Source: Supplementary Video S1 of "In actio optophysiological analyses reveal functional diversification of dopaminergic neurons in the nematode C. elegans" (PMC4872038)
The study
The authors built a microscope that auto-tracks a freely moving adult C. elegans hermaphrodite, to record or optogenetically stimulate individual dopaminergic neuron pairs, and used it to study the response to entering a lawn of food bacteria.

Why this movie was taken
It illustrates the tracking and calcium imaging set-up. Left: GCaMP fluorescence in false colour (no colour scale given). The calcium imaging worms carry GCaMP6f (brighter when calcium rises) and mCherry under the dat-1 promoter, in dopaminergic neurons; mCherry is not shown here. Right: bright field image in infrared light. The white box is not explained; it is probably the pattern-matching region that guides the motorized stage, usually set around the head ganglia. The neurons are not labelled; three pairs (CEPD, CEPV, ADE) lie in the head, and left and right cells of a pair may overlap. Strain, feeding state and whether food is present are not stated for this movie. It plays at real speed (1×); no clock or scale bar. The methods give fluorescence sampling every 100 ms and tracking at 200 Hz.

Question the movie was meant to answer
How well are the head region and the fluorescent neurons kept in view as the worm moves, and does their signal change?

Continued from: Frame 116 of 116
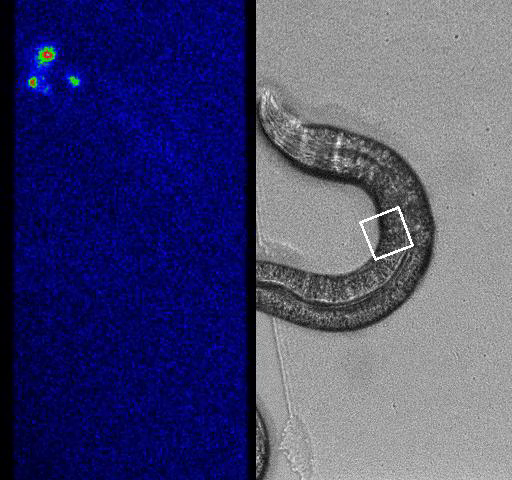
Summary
Dopaminergic CEP neurons extend ciliated dendrites to the nose. From other work, they sense bacterial texture, and dopamine slows locomotion on food. Here the adult crawls forward by passing each head bend tailward. From frames 1 to 56, before entry, deep head bends to either side evoke no sustained GCaMP rise in the two presumed CEP sources, and neither does a possible graze of the nose along the lawn edge at frames 38 and 39. The edge appears by frame 32, the ground beyond it glows in the GCaMP channel as bacteria can, and the nose crosses it between frames 56 and 61. Crawling continues at about a fifth of a body width per frame, with no sustained rise until about frame 73, when the weaker source enlarges. By frame 76 it overtakes its neighbour, reaching about four times its earlier area. The worm never stops: its trunk eases to roughly three-quarters of its earlier speed from about frame 70, drops to about a third near frame 90, and stays near half through frame 116, with that source still elevated. Food contact, CEP calcium elevation and strong slowing thus come in the expected order, but the first easing begins no later than the rise, and the movie shows neither dopamine release nor causation. In other work, dopamine-deficient worms still slow on first entering food, and the dopamine effect takes time to develop (PMC13401234).

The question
The movie answers this partly. Tracking holds the head well through most of the forward crawl (frames 1 to 49), despite deep bends. The box slips forward at frame 54 and again by frame 74. By frame 109 it has moved off the pharynx, and at frame 116 it sits on the trunk, with the head at the edge of view. The fluorescent cells remain visible throughout. Their signal does change: one presumed CEP source rises from about frame 73 to 77 and stays well above its flicker before entry. A calcium response is the likely reading. Brief dips at frames 88 and 113 to 114, as the head changes posture, and a nose that blurs soon after the rise begins show that focus or tilt also affects the signal, which cannot be corrected without mCherry.

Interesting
1. The CEP response appears unequal and delayed: one source rises strongly about 15 frames after nose entry, while its neighbour gains much less. Dorsal and ventral CEP pairs might differ in contact or sensitivity. Confidence is moderate for the asymmetry, low for its cause. Ratiometric imaging of identified CEPD and CEPV cells over repeated entries, including in *trp-4* mutants, would test it.

2. The possible ADE source brightens intermittently in the lawn (around frames 92 to 96 and 105 to 107) and most strongly from 111 to the end. ADE might respond later than CEP, perhaps to accumulated contact. Confidence is low, because similar sharpening occurred before entry and the last episode begins as the CEP sources dim. Volumetric imaging with mCherry, or in worms lacking ADE, would separate calcium from focus.

3. The worm twice postpones its opposite head swing in the lawn (frames 61 to 67 and 94 to 109), the second time curling back toward the edge from inside. Food might bias turning and help retention, but a brief version occurred before contact (frames 26 to 28). Confidence is low. Compare head-swing timing on and off food in wild-type and dopamine-deficient *cat-2* worms.

